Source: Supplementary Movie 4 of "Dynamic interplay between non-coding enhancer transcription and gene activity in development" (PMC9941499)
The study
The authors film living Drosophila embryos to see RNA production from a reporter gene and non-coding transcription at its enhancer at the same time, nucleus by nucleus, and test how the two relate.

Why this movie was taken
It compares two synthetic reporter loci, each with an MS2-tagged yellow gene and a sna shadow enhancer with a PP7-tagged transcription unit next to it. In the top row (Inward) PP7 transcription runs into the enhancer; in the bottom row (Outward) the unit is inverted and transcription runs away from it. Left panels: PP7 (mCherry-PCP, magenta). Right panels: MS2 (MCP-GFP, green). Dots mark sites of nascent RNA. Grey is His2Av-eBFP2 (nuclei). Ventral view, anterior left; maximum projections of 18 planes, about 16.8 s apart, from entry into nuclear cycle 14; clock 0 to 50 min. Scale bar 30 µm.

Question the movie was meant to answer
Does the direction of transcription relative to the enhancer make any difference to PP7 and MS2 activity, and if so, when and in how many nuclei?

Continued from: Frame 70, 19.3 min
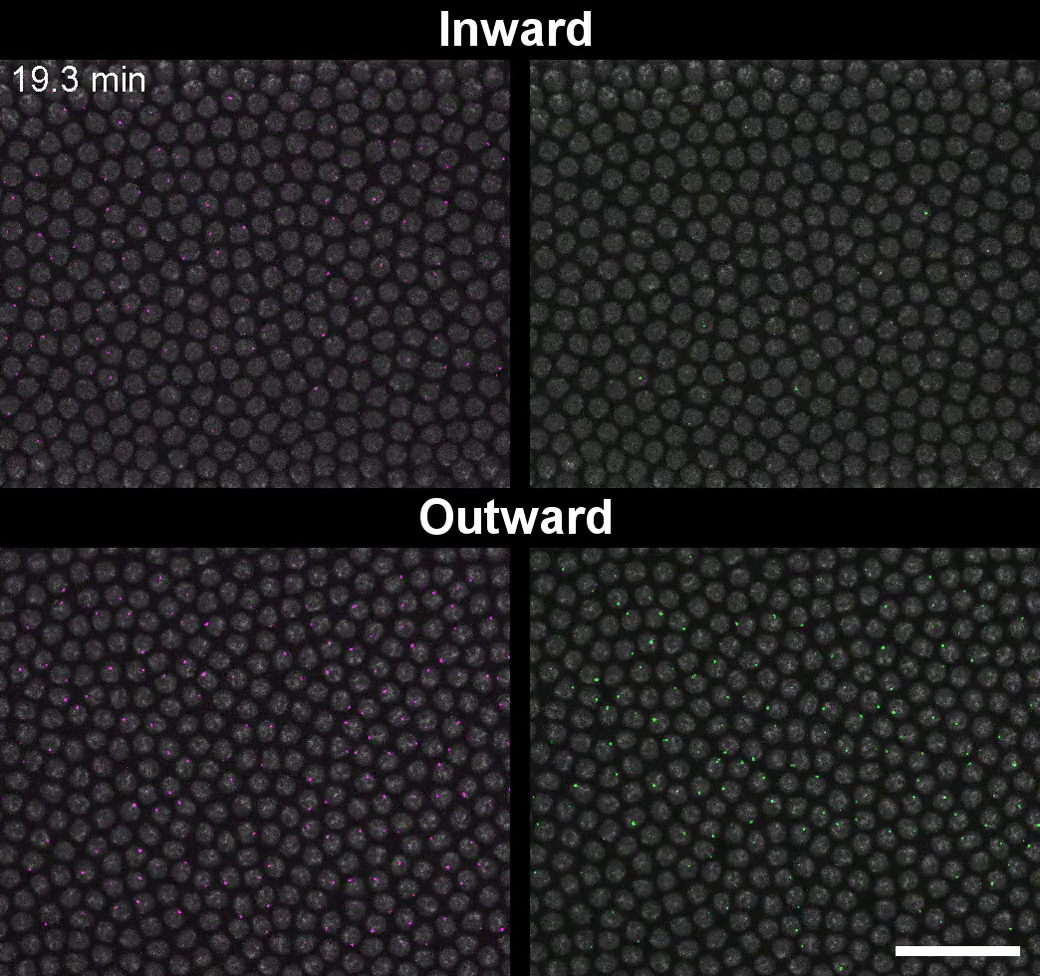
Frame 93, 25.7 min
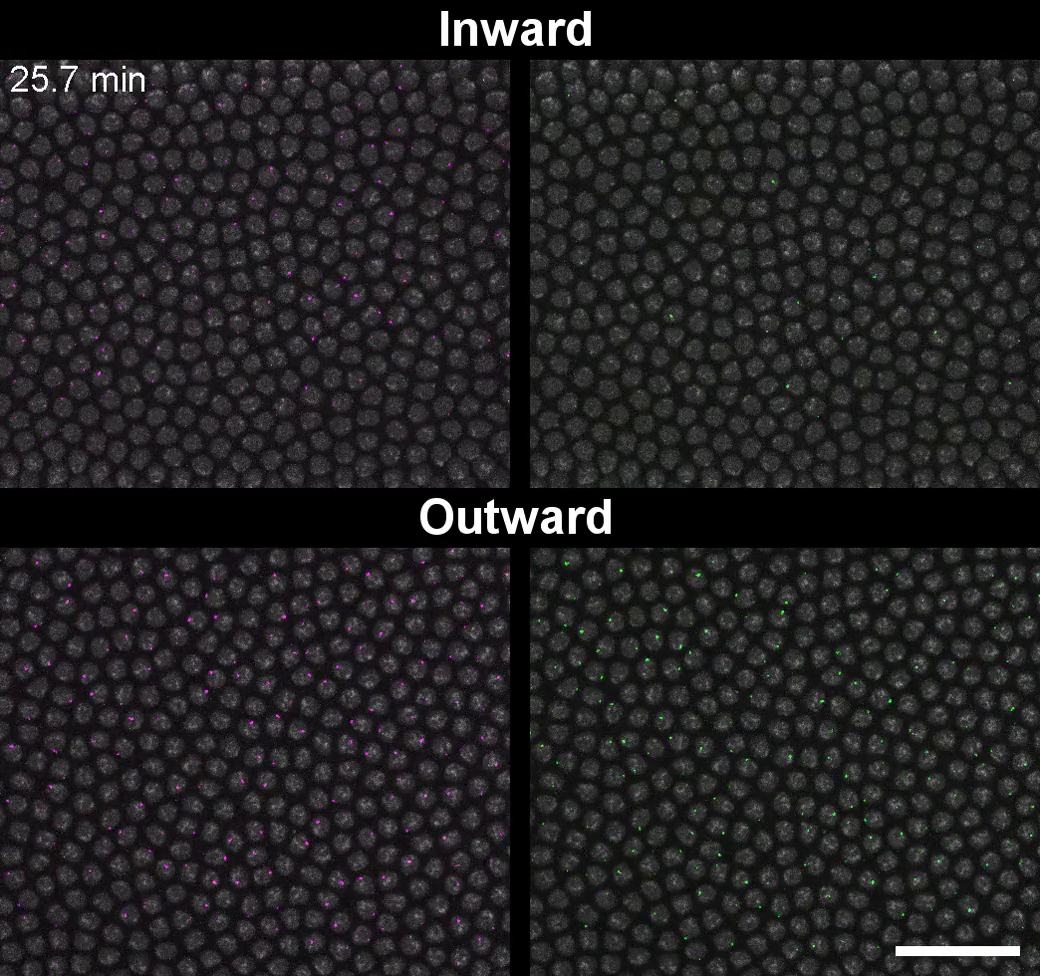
The Inward enhancer keeps a low but renewable yellow output while its non-coding unit stays active. Yellow sinks to about five nuclei near 21 to 22 min and then recovers to roughly ten to fifteen, with dots about as bright as earlier ones, so yellow fires more rarely here without firing much more weakly. The nucleus toward the quieter flank goes quiet by about 21 min, and a bright MS2 dot returns at the same place from about 24 min, as expected if the locus can be engaged again. Other nuclei, including a few anterior ones, carry signals too. PP7 still marks nearly 90 Inward nuclei, some brightly near the middle, so activators probably still reach the enhancer even though yellow is rarely engaged.

The Outward locus keeps both promoters active in about 130 to 150 nuclei, with individual MS2 dots fading and others appearing. Its activity also keeps extending into nuclei near one lateral margin: over this interval the share with yellow there rises from about a quarter to a third, and PP7 rises with it. Tissue drift may contribute, but the opposite margin stays active, so gradual recruitment where Dorsal or Twist input is weaker is plausible. The joint spread fits a shared enhancer serving both promoters, while the directional difference in yellow persists.

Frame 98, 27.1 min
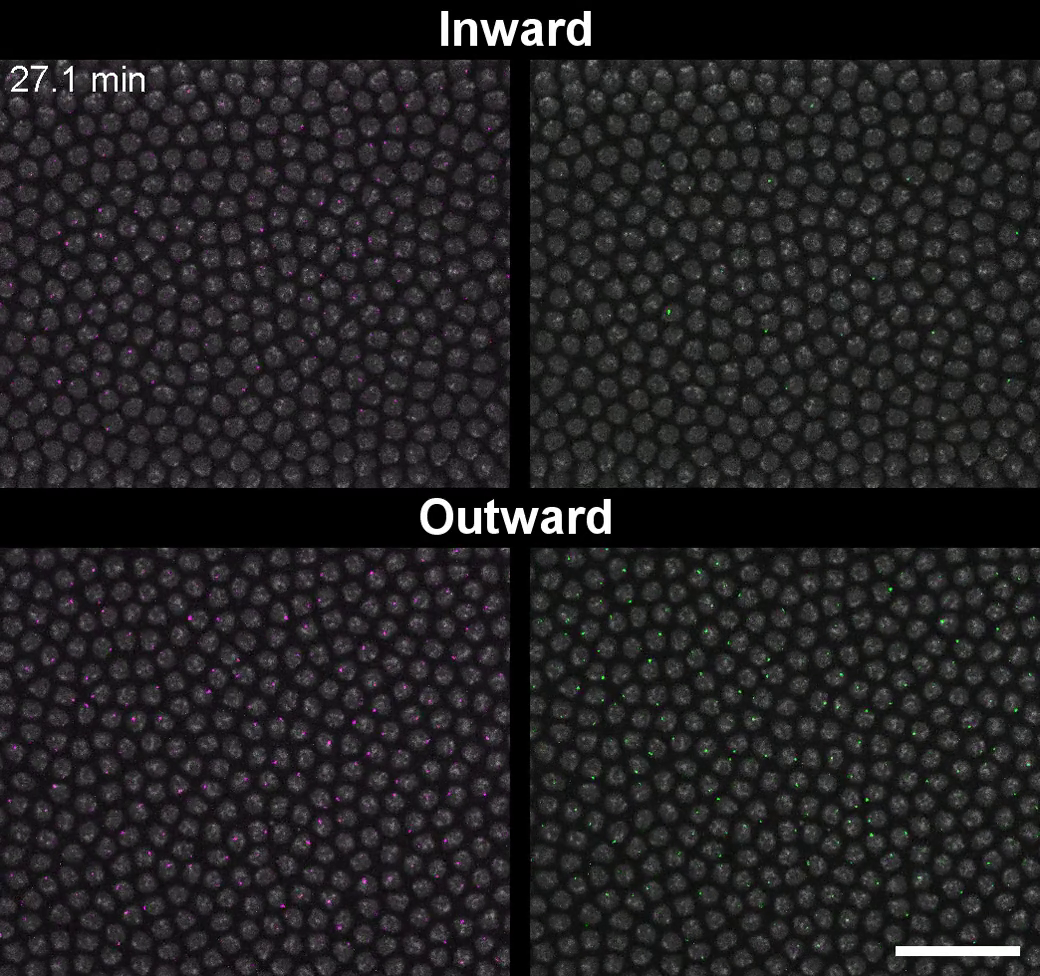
Neither enhancer changes its population-wide output over these 1.4 minutes, but individual loci in both embryos trade activity, as expected of intermittent initiation. In Inward, yellow still fires in roughly ten nuclei. One anterior nucleus holds and strengthens its MS2 dot, so polymerases are probably still loading there, while the clear dot in a nucleus near the quieter flank fades out and another appears nearer the middle. Inward PP7 turns over too, with the bright group near the middle weakening as other nuclei gain dots.

The strengthening yellow locus has no comparably bright PP7 dot. That would fit yellow escaping when few polymerases cross the enhancer, but competition would look the same, and one nucleus cannot decide it.

In Outward, some PP7 dots brighten over several frames and persist, and yellow fades in some nuclei near the lateral margin while new, bright MS2 dots arise farther posterior. Dozens stay active, so the directional contrast in yellow holds.

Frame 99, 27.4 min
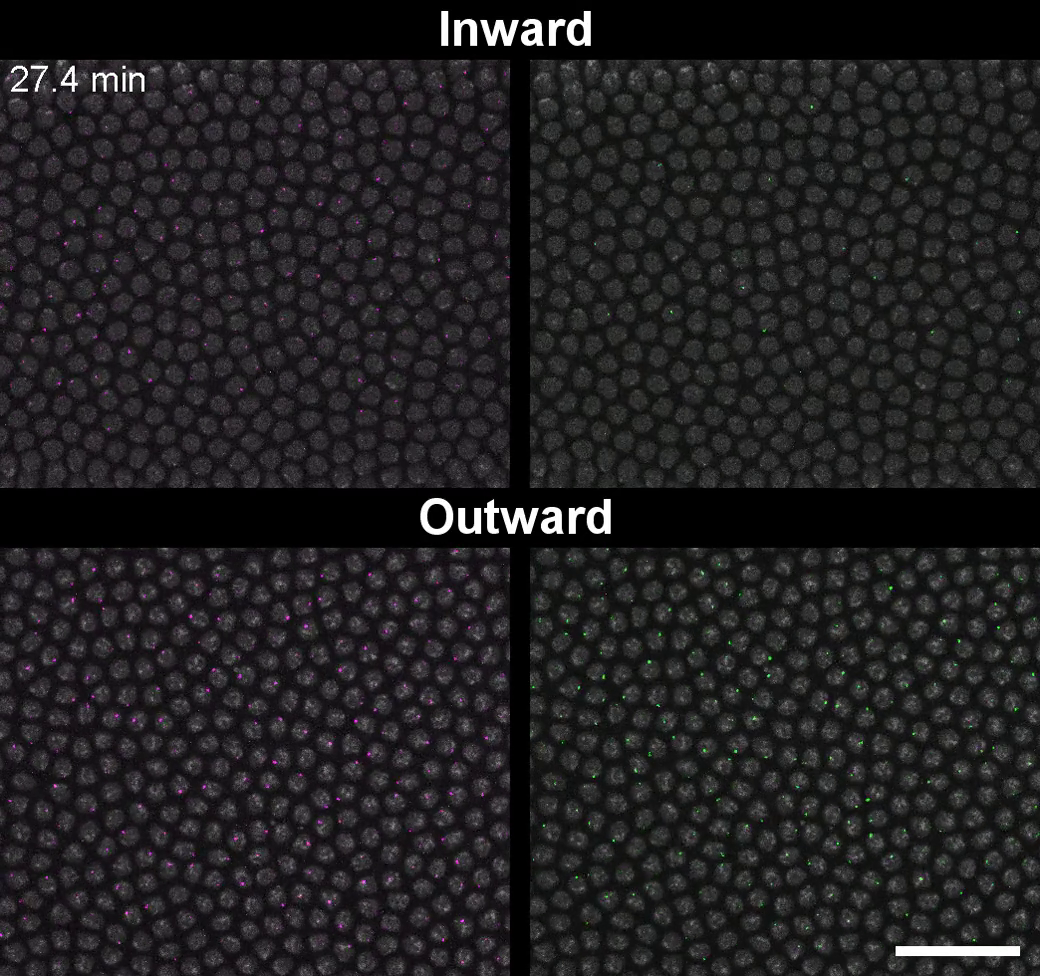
Neither locus changes its population-wide output over this single 17-second step. Inward yellow still fires in roughly ten to fifteen nuclei, with PP7 weak but scattered across about 80, while Outward keeps each promoter active in well over a hundred, mostly in the same nuclei as one frame earlier.

The anterior Inward nucleus whose MS2 dot had strengthened now dims, which weakens my suggestion that polymerases were still loading there, although one frame cannot show that its burst has ended. Another Inward nucleus near one lateral edge brightens, and a few faint yellow dots appear.

In Outward, a bright posterior MS2 dot nearly disappears while one nearer the middle strengthens. Run-off of polymerases spread along yellow should take several frames, so so sharp a loss more likely reflects clustered polymerases finishing together or the locus being poorly captured. The smoother Inward histone texture again looks like compression, which could also hide weak dots.

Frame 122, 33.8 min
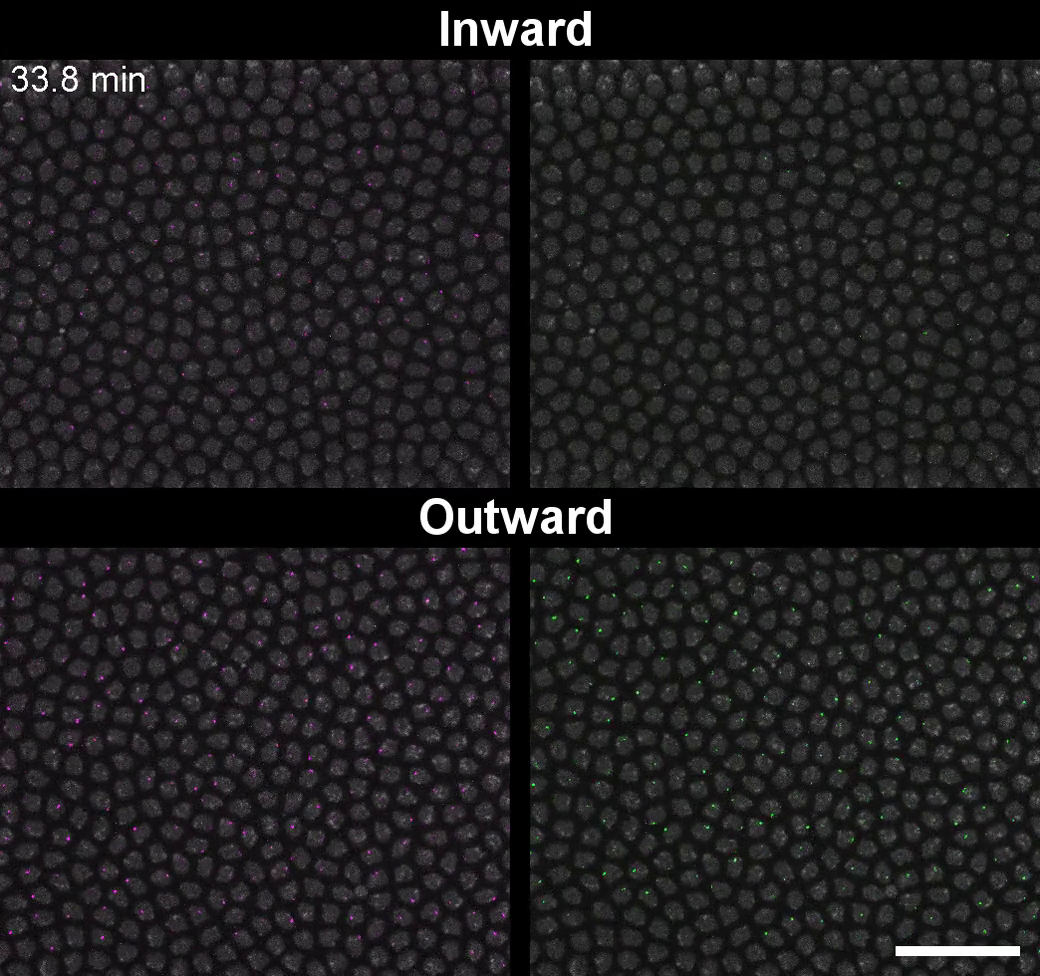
Inward yellow has become rarer still: only three to five nuclei now show clear MS2 dots, down from roughly ten, and PP7 has fallen from about 80 to 57 nuclei. The joint decline fits weak enhancer drive better than promoter competition, although bleaching or depth could hide faint loci.

The Outward enhancer keeps both promoters active in well over a hundred nuclei. Individual dots turn over, with bright central yellow dots fading while a cluster of anterior nuclei near one lateral margin fires strongly. Direction therefore still matters well into cycle 14.

Outward nuclei are also changing: their bright histone foci fade and their outlines become more angular, first anteriorly and then toward the middle. Known nuclear elongation during cellularization, or movement relative to the imaged depth, probably explains this. Because reporter dots persist there, the texture change does not signal transcriptional shutdown.

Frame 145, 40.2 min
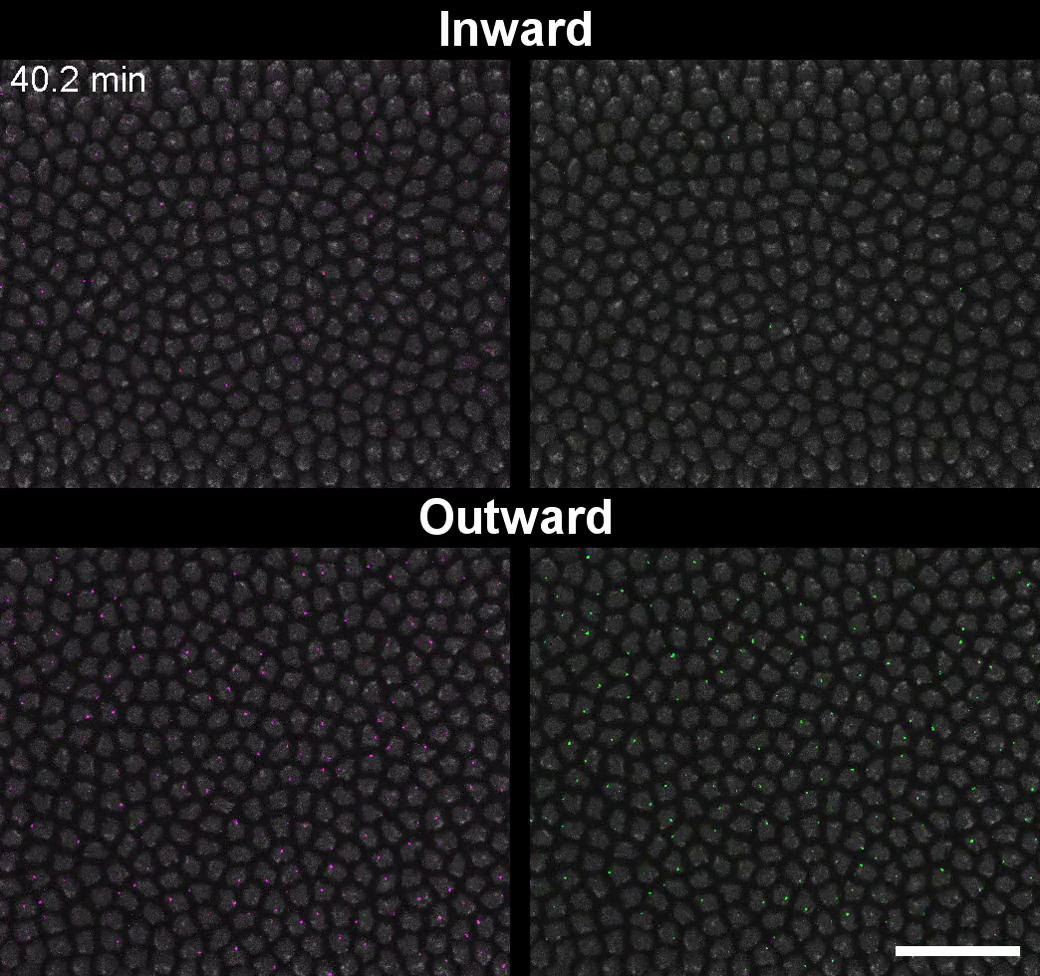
The Inward enhancer has now almost stopped driving yellow, and its own non-coding transcription is fading too. Only one nucleus near the middle shows a clear MS2 dot, with perhaps a faint one posteriorly, while PP7 dots are fewer and weaker. If interference depended only on polymerases crossing the enhancer at that moment, yellow should recover as PP7 falls. It does not, so the enhancer has probably lost activator engagement more lastingly, although sparse crossing below detection could still interfere.

The Outward locus still fires both promoters in dozens of nuclei. Yellow turns over: the strong anterior cluster is less prominent, and bright MS2 dots mark more posterior nuclei.

Inward nuclei have also become angular and some narrower, especially away from the flanks, probably as cellularization advances and ventral cells rearrange before gastrulation. Outward nuclei changed shape earlier yet keep bright dots, so nuclear remodelling alone is unlikely to silence Inward, though differences in depth could hide some weak loci.

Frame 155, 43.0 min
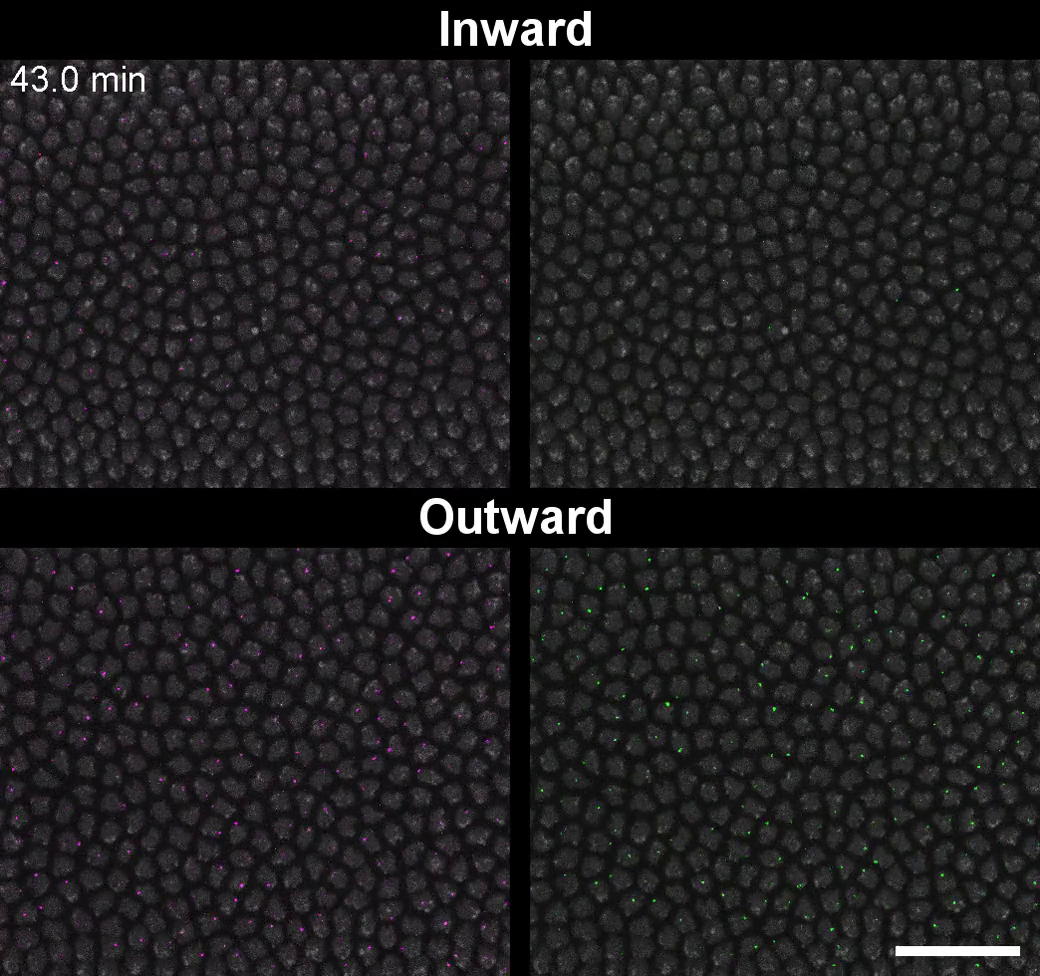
The Outward enhancer keeps recruiting polymerases to both promoters, while the Inward enhancer stays nearly silent for yellow without being fully shut. In Outward, over a hundred nuclei remain active but exchange roles: anterior yellow dots near one lateral margin persist for about two minutes and then fade, whereas a nucleus nearer the middle goes from a weak MS2 dot to a bright one within a frame or two and holds it for the next minute and more. The sustained signal suggests repeated initiation rather than flicker. PP7 marks a matching position there and strengthens too, as expected if one enhancer serves both promoters.

In Inward, the middle nucleus's MS2 dot dims after about 41 min but is still faintly present, while the posterior dot that was just emerging at 40 min has stayed on and peaked near 42 min, so it is a genuine transcription site. No PP7 dot is detectable beside it. PP7 elsewhere still marks about 40 scattered nuclei, some more strongly anteriorly, so its decline is uneven. Inward nuclei sit only slightly closer together, and no furrow is visible.

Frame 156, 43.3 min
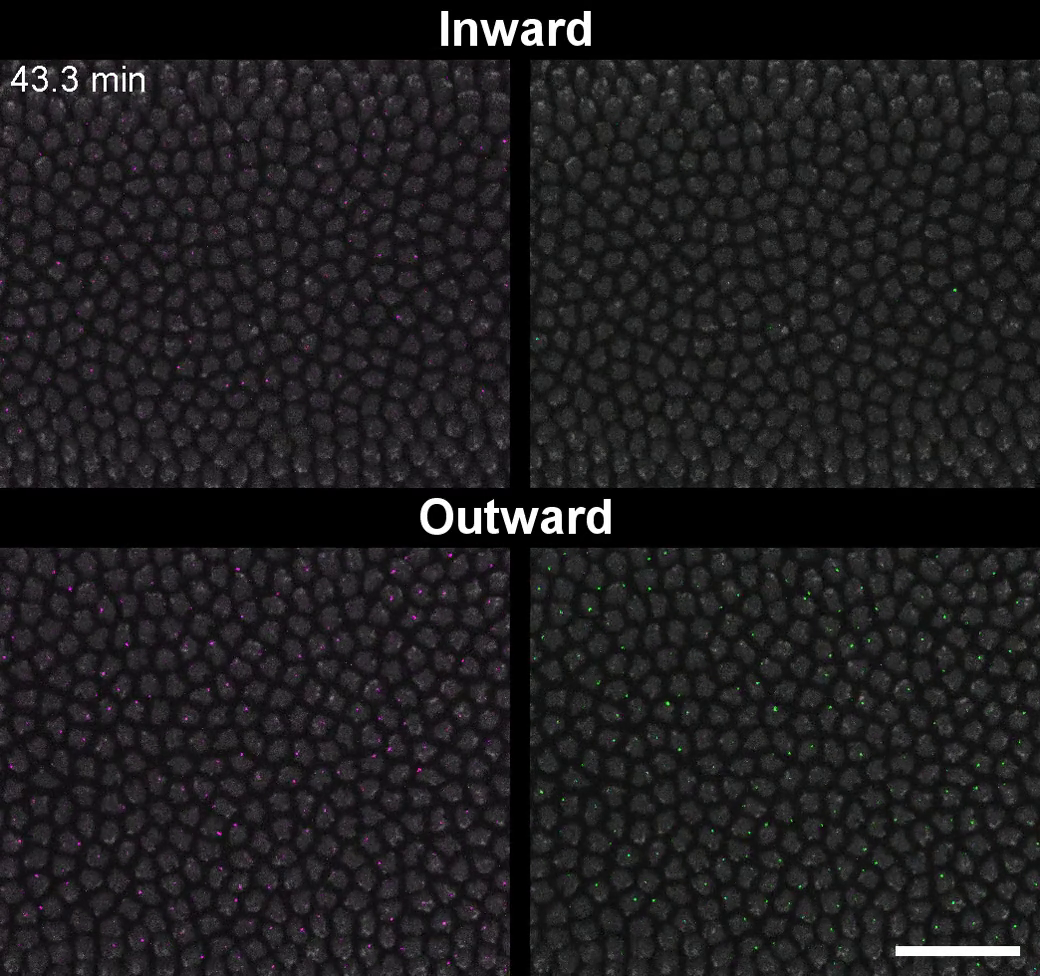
Neither enhancer changes its population-wide output over this single 17-second step. In Outward, dozens of nuclei keep firing both promoters, and the nucleus nearer the middle retains its bright MS2 dot, while a few PP7 dots strengthen and others weaken.

In Inward, the posterior nucleus holds its MS2 dot and brightens slightly, which supports reading it as a genuine transcription site. It has no comparably bright PP7 dot, so yellow is again active where little non-coding RNA is detectable, but one nucleus cannot separate escape from interference from promoter competition.

Most of the clearer Inward PP7 dots stay in their nuclei, though one at the anterior edge weakens and two neighbouring nuclei toward one lateral side gain small dots. Non-coding transcription is therefore still being detected at this enhancer while yellow stays nearly silent, but these changes are too brief to establish new bursts. The smoother Inward histone texture again looks like compression.

